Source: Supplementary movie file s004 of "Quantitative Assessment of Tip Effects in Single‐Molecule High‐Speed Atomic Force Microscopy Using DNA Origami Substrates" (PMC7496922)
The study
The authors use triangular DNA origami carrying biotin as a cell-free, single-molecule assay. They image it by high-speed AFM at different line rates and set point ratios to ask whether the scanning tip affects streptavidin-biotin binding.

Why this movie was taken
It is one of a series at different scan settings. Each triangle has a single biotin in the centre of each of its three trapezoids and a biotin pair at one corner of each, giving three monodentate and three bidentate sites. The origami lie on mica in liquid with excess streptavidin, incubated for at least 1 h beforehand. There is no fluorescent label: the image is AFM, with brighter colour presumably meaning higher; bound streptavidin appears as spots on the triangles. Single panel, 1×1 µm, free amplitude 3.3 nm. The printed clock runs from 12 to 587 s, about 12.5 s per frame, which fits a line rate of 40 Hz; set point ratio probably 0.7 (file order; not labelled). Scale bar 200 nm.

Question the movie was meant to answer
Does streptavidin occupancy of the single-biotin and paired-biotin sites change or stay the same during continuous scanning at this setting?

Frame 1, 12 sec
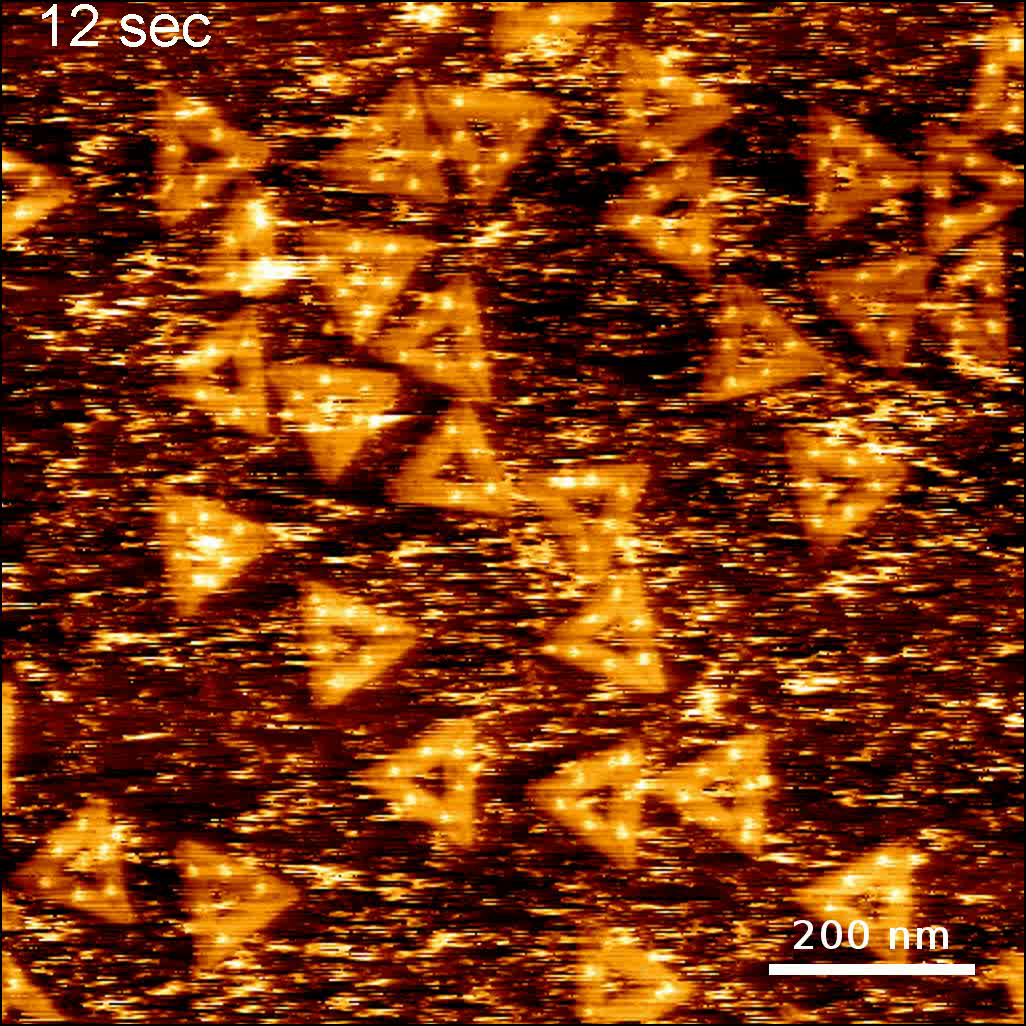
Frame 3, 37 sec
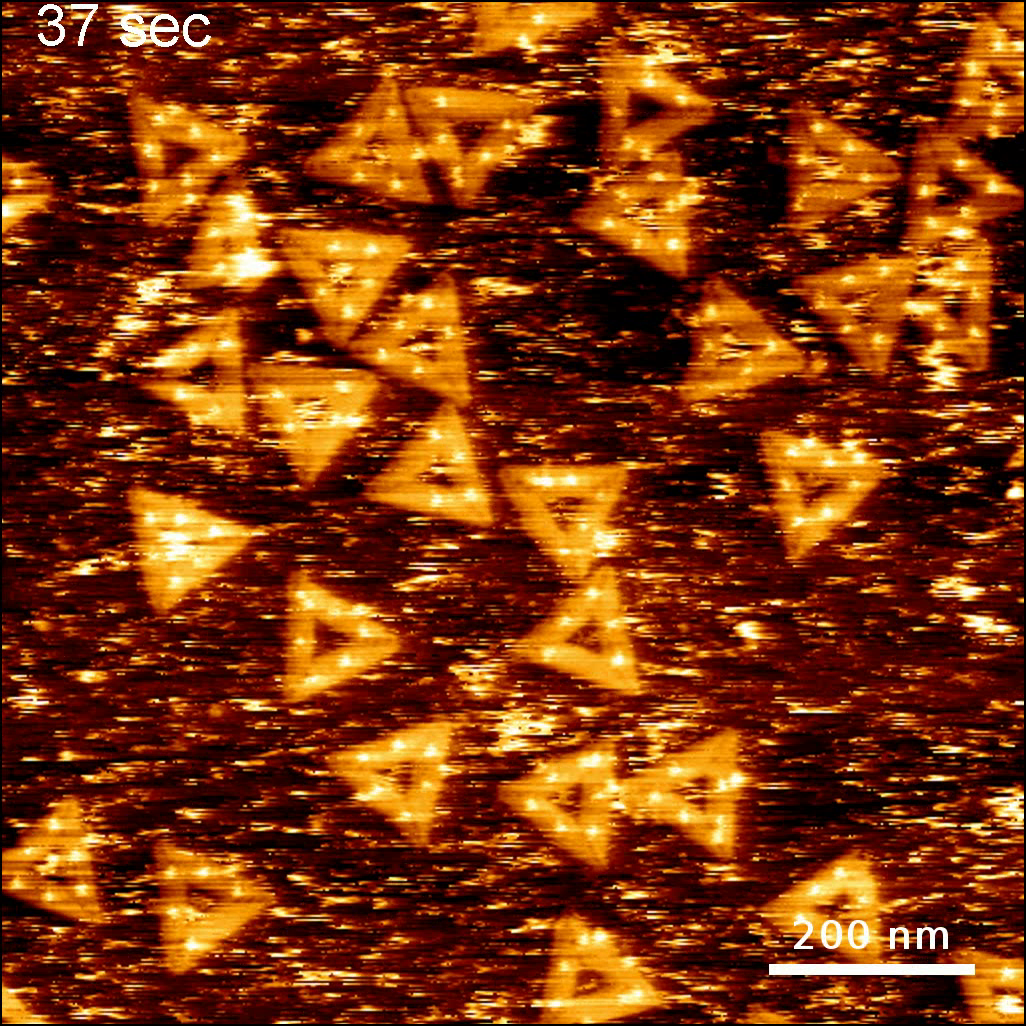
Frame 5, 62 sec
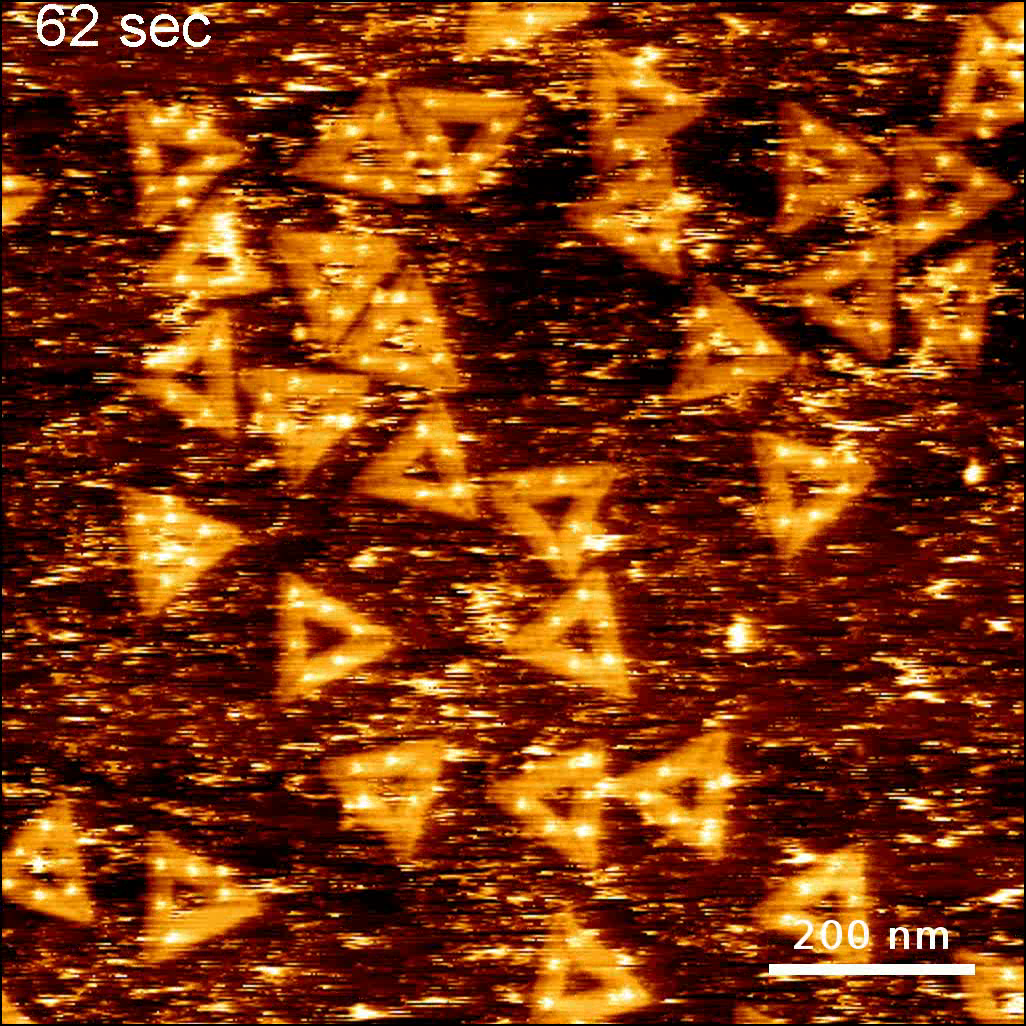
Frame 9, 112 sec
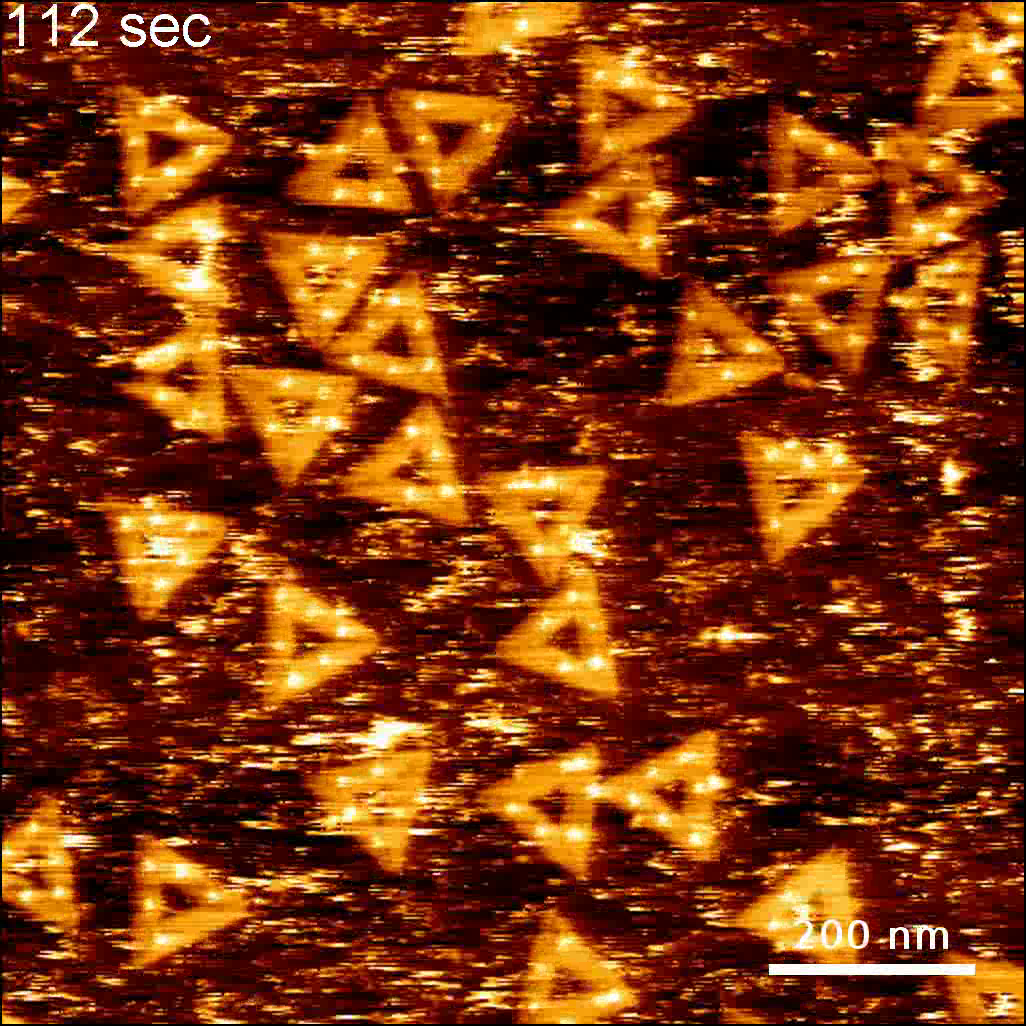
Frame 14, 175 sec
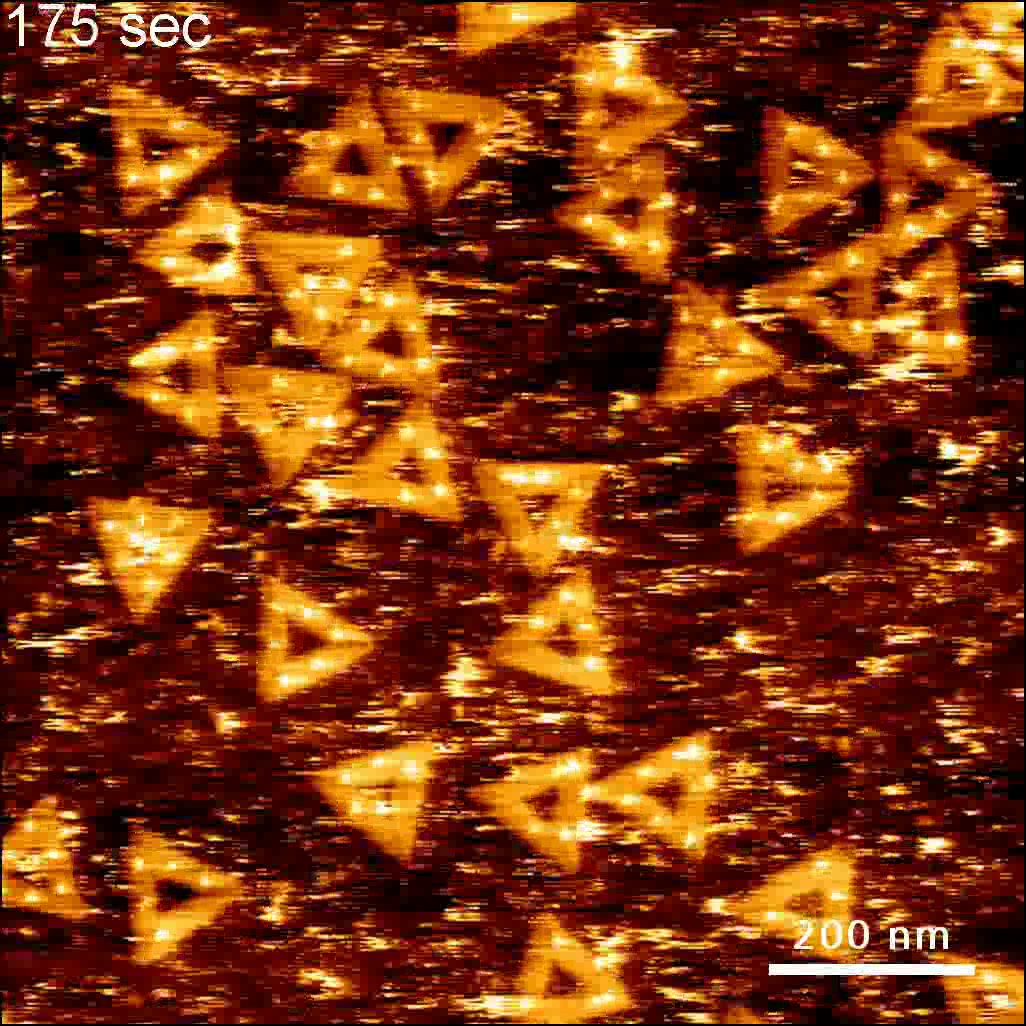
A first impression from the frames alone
Paired-biotin sites turn over about as often as single sites. My site scoring gave 22 lasting losses at paired sites and 21 at single sites, with 17 and 16 gains. Established: two-pocket binding should make complete release much rarer. One pair site empties at 125 s, refills at 362 s and empties again at 475 s. Inference: many nominal pairs may be held by one bond only, because a strand is missing or the geometry prevents two-pocket binding. Alternatively, part of the scored turnover is detection loss common to both classes. The larger net decline at single sites would then come from a small imbalance, not from a much higher release rate.

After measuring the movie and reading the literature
Double-anchored proteins fall off as often as single-anchored
In this scanning-probe movie, streptavidin leaves sites that offer two biotins about as often as sites that offer one (27 against 29 lasting losses), although the same measurement shows the two-biotin sites holding several times longer in two harsher movies of the series.

Streptavidin held by two biotins should need both bonds broken before it leaves, so paired sites ought to lose protein much more rarely than single sites. The first reader counted about equal losses. I repeated the count without hand scoring.

What could not be tested comes first. There is no movie without a scanning tip, no raw trace and retrace, and no check of strand incorporation. The cause is therefore inferred. Equality is not proven either: the intervals allow about a twofold difference, and one looser model gave 2.05 (1.20-3.36), though it called dim occupied sites empty.

Twenty-two triangles were tracked, with biotin-free mirror positions as controls (2.5% above threshold). Lasting losses were 27 at 66 paired sites and 29 at 66 single sites, with 19 gains each. The single-to-paired loss ratio was 1.21 (0.66-2.20), and 1.10 (0.67-2.11) after misdetection correction. In 12 uncrowded triangles there were 18 paired and 13 single losses. The named site empties, refills and empties again at the stated times. The observation stands.

The same pipeline can see a large difference. Single sites lose protein 8.9 times faster in s017 (3.4-28) and 4.2 times faster in s006 (2.8-6.6). Intervals include parity in s003 and s005, and s016 is borderline at 1.66. Near parity thus belongs to this movie and two of five others. Since pairs of this design clearly outlast single sites in two movies, one-bond pairs are an unlikely general explanation, unless preparations differ. Paired losses here are not clustered, though that test is weak. Detection loss alone is unlikely, given long gaps and clean steps in 18 of 27 paired losses, but 15 of 29 single losses are not clean. I infer a background loss common to both classes, with single-bond loss rising above it under harsher scanning. My earlier idea that pairs refill faster did not survive testing (gain ratio 0.55-4.76). Fewer paired sites are never filled (2 against 9).

The movie matches Fig. S2, 40 Hz, SR 0.8. Figs S4 and 5 already show both yields near 80% at this setting, and Fig. 1c a blinking pair. Paired loss rates and event counts are absent, and the single-site constant in Fig. S9 is much larger than my loss rate. PMC11475364 found two-strand sites fluctuating less, with outliers attributed to a lost strand. This is a quantified case of a known effect, of modest interest.

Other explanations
1. Many nominal pairs are held by one bond (missing strand, strained geometry, or separate proteins). About 25% as the main cause here. For: PMC11475364 already suggests a lost staple for outlier two-linker sites; PMC12257290 describes two-pocket T4 binding as strained with about 80% yield at marker pairs. Against: the same design gives 14 paired against 27 single losses in s006 (bound frames 1642 and 840) and 11 against 33 in s017 (1538 and 821), so most pairs there behave differently from single sites; and paired losses here are not clustered in a weak subset (variance/mean 1.10, simulation 0.75-1.44; 43 loss-free sites, simulation 35-50). The clustering test has little power, and preparations may differ between movies. Strand incorporation itself was not testable.

2. Detection loss common to both classes. About 20% as the main cause. For: 9 of 27 paired and 15 of 29 single losses are not clean steps; the ratio depends on the emission model. Against: control false positives 2.5%, many gaps last 10-40 frames, neighbouring spots persist, near parity remains in the misdetection model. Raw trace/retrace data are not available.

3. Crowding or handedness artefact. Under 5%: near parity remains in uncrowded triangles (18 and 13) and in one handedness (17 and 16).

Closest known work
PMC7496922 (source, opened): same movie. Overlapping yields at 40 Hz and a blinking paired site are shown; the overall conclusion is that pairs are less disturbed. Left as new: site-by-site loss counts and rates for both classes with controls, and their comparison across six movies.

PMC11475364 (opened): HS-AFM of streptavidin on origami with one- and two-strand T7 linkers, about 400 sites. Two-linker sites fluctuate less (35% against 88%), and outliers are attributed to loss of one biotinylated staple. Same mechanism idea, opposite result on average; different origami, linker and scan speed.

PMC12257290 (passages opened): T4 two-biotin marker sites reach only about 80% yield; two-pocket binding described as strained. Static yields only.

PMC7096159 (abstract only): unbinding force depends on tethering geometry, 100 to over 400 pN.

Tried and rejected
HMM with learned empty state: ratio 2.05 (1.20-3.36) in all triangles, 1.38 (0.61-2.8) in uncrowded ones; down-weighted because dim bound sites were called empty. Faster refilling of pairs: not shown. Weak-pair cluster: no excess. s003 has only 33 sites per class and a wide interval. Only 10-13 triangles per extra movie were used. SR and LR of s016 and s017 rest on file order and clock, with layouts resembling Fig. S1 at 40 and 50 Hz; s006's setting rests on file order. First HMM script returned nothing and background jobs were killed (34-35); both were rerun (27, 36, 38, 42).

